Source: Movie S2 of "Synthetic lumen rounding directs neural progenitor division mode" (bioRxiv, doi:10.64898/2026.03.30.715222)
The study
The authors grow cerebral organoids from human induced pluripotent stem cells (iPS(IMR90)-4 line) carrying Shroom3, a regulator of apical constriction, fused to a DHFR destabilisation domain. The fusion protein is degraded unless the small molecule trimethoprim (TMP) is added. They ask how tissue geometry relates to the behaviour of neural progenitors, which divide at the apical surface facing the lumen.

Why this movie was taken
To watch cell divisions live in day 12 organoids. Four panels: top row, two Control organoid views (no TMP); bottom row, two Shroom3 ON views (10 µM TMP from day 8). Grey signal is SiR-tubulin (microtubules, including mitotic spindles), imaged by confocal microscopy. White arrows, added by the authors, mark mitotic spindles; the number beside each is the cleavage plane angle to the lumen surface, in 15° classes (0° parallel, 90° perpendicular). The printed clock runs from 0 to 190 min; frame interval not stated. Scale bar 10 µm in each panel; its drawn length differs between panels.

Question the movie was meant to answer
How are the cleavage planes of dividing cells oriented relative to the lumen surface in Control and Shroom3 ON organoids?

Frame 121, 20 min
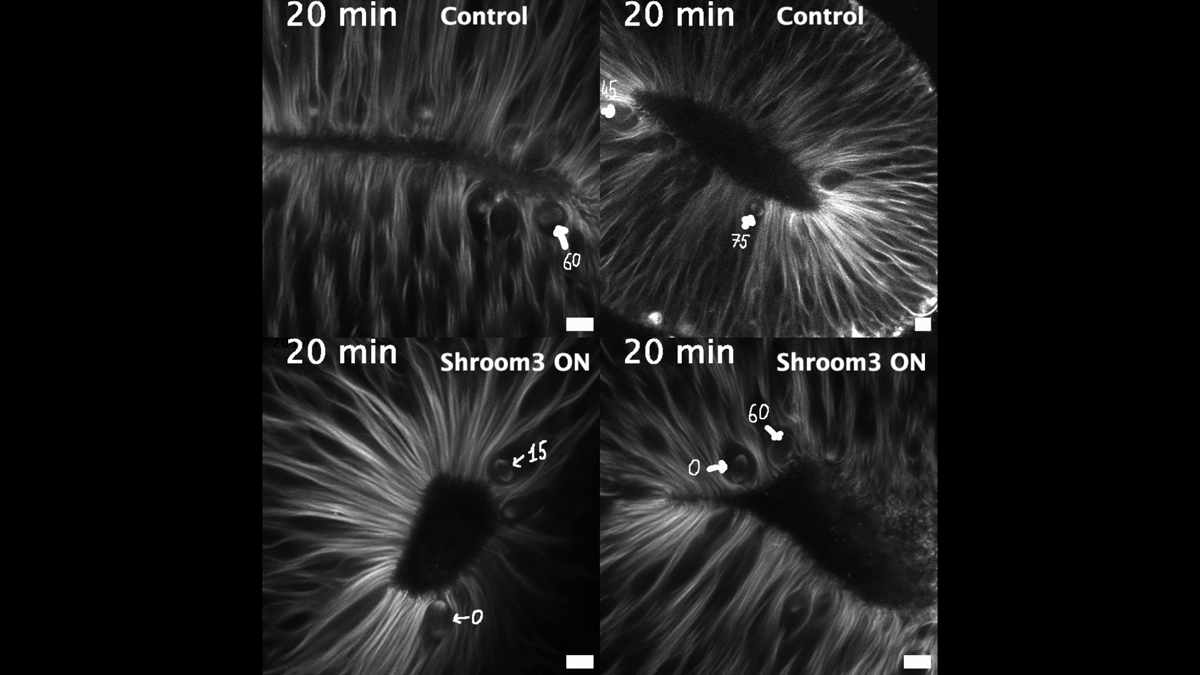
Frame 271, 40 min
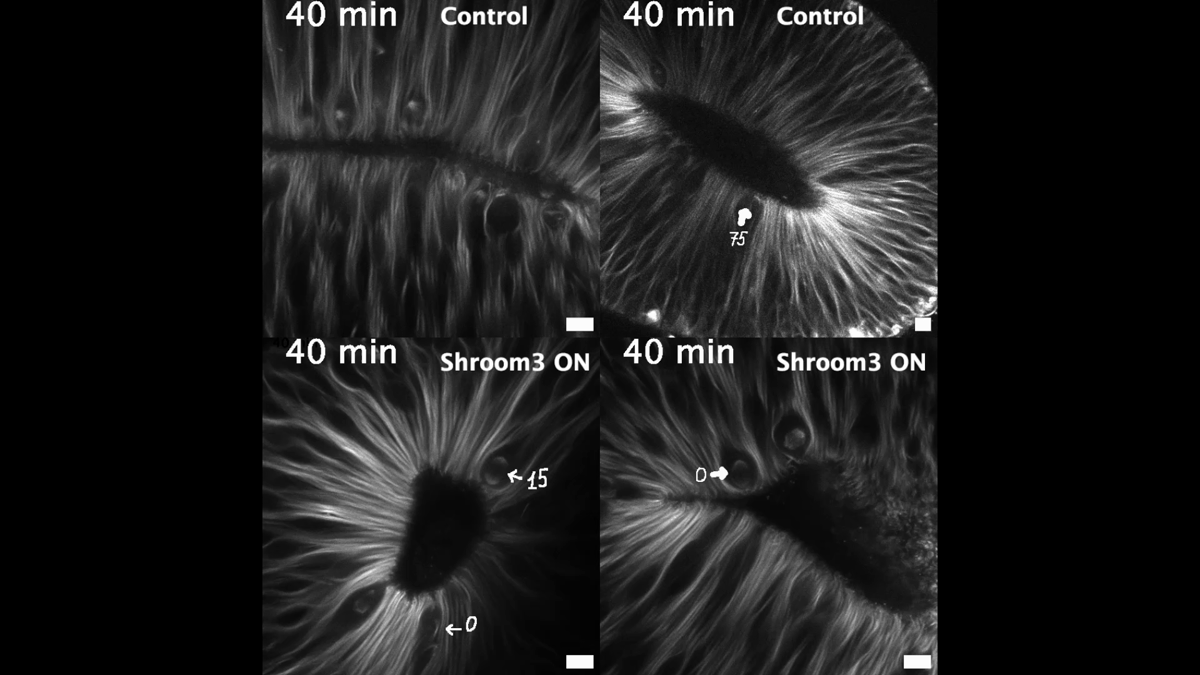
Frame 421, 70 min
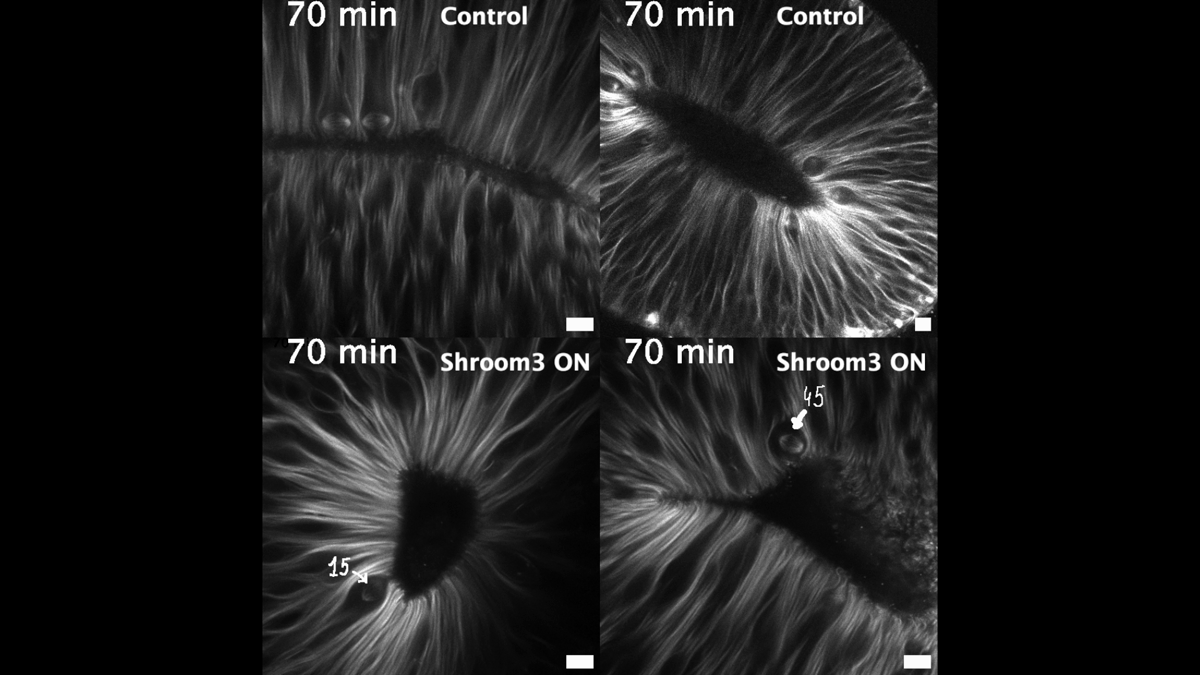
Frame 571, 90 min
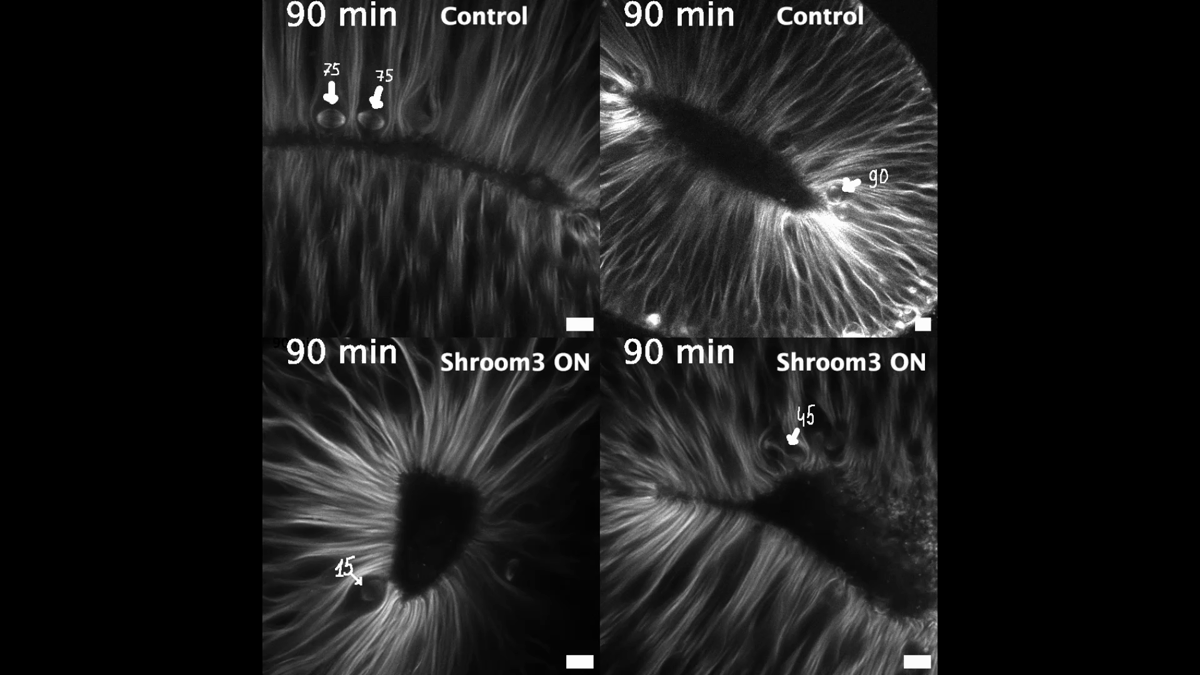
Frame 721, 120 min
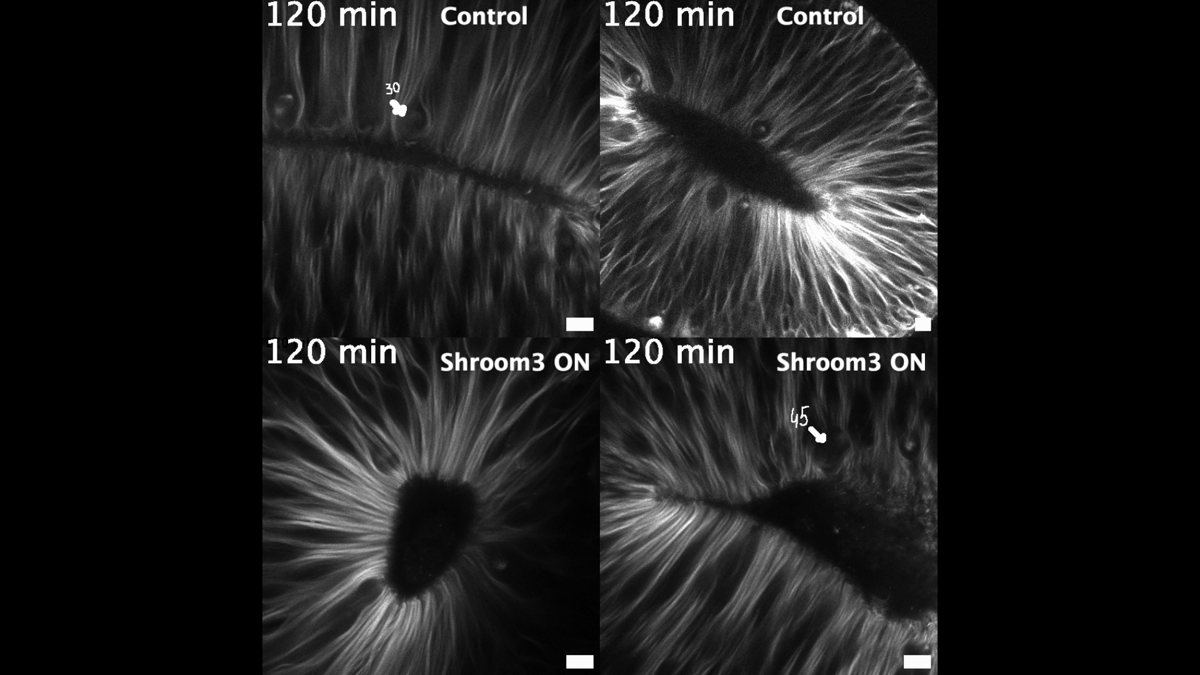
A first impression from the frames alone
Control spindles start steep and turn into the plane before anaphase. Seen: at 50 min each cell holds two tubulin foci stacked steeply toward the lumen, by 70 min the spindles lie along it, and both divide on that axis at 100 min (class 75°). The early axis resembles the final axis of the 0° and 15° Shroom3 ON cells. Inference: a radial axis could be a default of centrosome separation, with planar orientation reached by an active turn that Shroom3 stabilisation weakens. The foci could also have passed through the optical plane, so the apparent turn needs 3D support.

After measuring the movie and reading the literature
Control spindles turn level before cells divide
In two neighbouring human brain-organoid progenitors the early spindle poles stand steeply to the lumen, then lie along it about 20 minutes later and stay roughly so until division; spindles are already known to settle this way, and the one Shroom3 ON spindle that could be followed early swings just as far but ends oblique.

What could not be tested comes first: the movie is one optical plane at 10-min steps, without a centrosome or LGN/NuMA marker, so mechanism is untested, and the claim is about two cells.

When a progenitor divides beside the lumen, its spindle direction decides whether both daughters keep contact with that surface. The paper scores direction only at anaphase or telophase. The first reader noticed an earlier event: in two neighbouring Control cells the poles first stand steeply to the lumen and later lie along it.

That event is in the pixels, in 2 of 2 named cells. The 1,200 frames contain 20 time points. Cell A's axis makes 57 degrees with the lumen at 50 min, 40 at 60 min and 2 at 70 min, then stays within 10 degrees to 100 min. Pole separation remains 7.8-8.7 um until it lengthens to 10.9 um. Constant length with a falling angle is the mark of a turn within the image plane. Cell B goes from 70 degrees at 50 min to 5 at 70 min, then tilts back to 20. At 60 min its upper pole is nearly out of focus, so part of its path is unseen.

The larger inference fares less well. A shared radial start rests on two cells, perhaps three, side by side. None of the seven other cells measured in two movies goes from steep to planar, though most were first resolved late. The 0 degree and upper 15 degree Shroom3 ON spindles were already assembled at the first frame, so their final axis cannot be called a retained early one.

The idea that Shroom3 stabilisation weakens the turn came out against in the only Shroom3 ON spindle followed early (1 of 1). It swings 76 degrees between 40 and 60 min, as far as the Controls, and divides obliquely. Against the fitted lumen edge its axis is roughly 31, 24, 57, 40 and 41 degrees from 40 to 80 min, with wide ranges because the edge is kinked. It turns, and ends elsewhere. One cell settles nothing about Shroom3 in general.

The paper shows what appears to be this pair at division (Fig. 3A) and plots final angles (Figs 3B, 3F, S4, S5), never the turn. The nearest opened paper measures spindle rotation in human organoid radial glia (PMC12179144); near-random starts that align before anaphase are reported in fly wing disc (PMC4958339). Classic neuroepithelial papers could not be opened. This is a clear instance of known behaviour. What stays open is whether lumen rounding changes where the turn ends.

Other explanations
(1) Foci moving through the optical plane. Against: A keeps a constant separation. For: B's upper pole dims at 60 min. About 0.15 (A), 0.3 (B).
(2) Radial axis as a default of centrosome separation. For: A, B and possibly C start near 57-70 deg. Against: three neighbours in one field are not independent; the Shroom3 ON cell D is at 31 deg to the lumen when its pair is first resolved; other cells show mixed first axes; fly wing-disc starting angles are near random. About 0.12; not tested.
(3) Shroom3 stabilisation weakens the turn. This came out against the first reader in the only Shroom3 ON spindle followed from early on (1 of 1, cell D, class 45): image axis -41, +7, +35, +25, +20 deg at 40-80 min, a 76 deg swing in 20 min, separation 6.6-7.2 um until anaphase. Against the fitted lumen edge this is a median 31, 24, 57, 40, 41 deg, with ranges up to 29 deg wide because the edge is kinked: it passes near the plane and ends oblique. For the rival: the 0 deg and upper 15 deg Shroom3 ON cells keep steep spindles for 40-50 min, but they were assembled at frame 1, so their first axis is unseen. Loss of turning: about 0.1. A turn that ends at another or less firmly held angle: possible, about 0.25, resting on one cell.

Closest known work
Nearest opened: PMC12179144, GFP-tubulin time-lapse of human cerebral organoid radial glia every 5 min; measures spindle rotation rate and division angle, both raised by Hedgehog activation. Same tissue and readout; differs in age (5 weeks) and perturbation, and the passages read do not describe a steep start.
PMC4958339 (opened): fly wing disc, centrosome angles close to random at start of prometaphase, oriented on average 6.9 min later. Same event, other tissue.
PMC5110243 (opened): human and chimpanzee progenitors, plate orientation about every 1.1 min, starting only after a tight metaphase plate.
PMC4112548 (opened): mouse cortex, metaphase variability and astral microtubules; prometaphase excluded.
PMC3082188 (Peyre 2011, chick neuroepithelium) and PMC151436 (Haydar 2003, telencephalic spindle rotation) could not be opened; from memory Peyre describes an unaligned spindle turning planar, a lead only.
PMC6592681 (abstract only): epithelial geometry and spindle orientation in epidermis.
Left as new: two examples, in day 12 human organoids, of a steep start becoming planar within about 20 min. No new principle.

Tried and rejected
Against a general rule: 7 other cells were measured and none goes from steep to planar: Shroom3 ON cell D, one Control right-panel cell (20 to 42 deg in image coordinates), four S4 cells changing 7-19 deg, and one S4 Control cell near (700,199) excluded because three foci at 110 and 150 min suggest a multipolar spindle or a neighbour. Lower wall of the left Control panel: no followable pole pair. Lower-left 15 deg Shroom3 ON cell (40-100 min) and second 45 deg cell: followed by eye only, too faint to fit. Automatic pole refinement for B at 80 and 100 min first jumped to nearby structure; the fixed-window fit of a check is used. First crop fell on the black margin. Movies S1 and S3 not opened: they show lumens, not spindles.

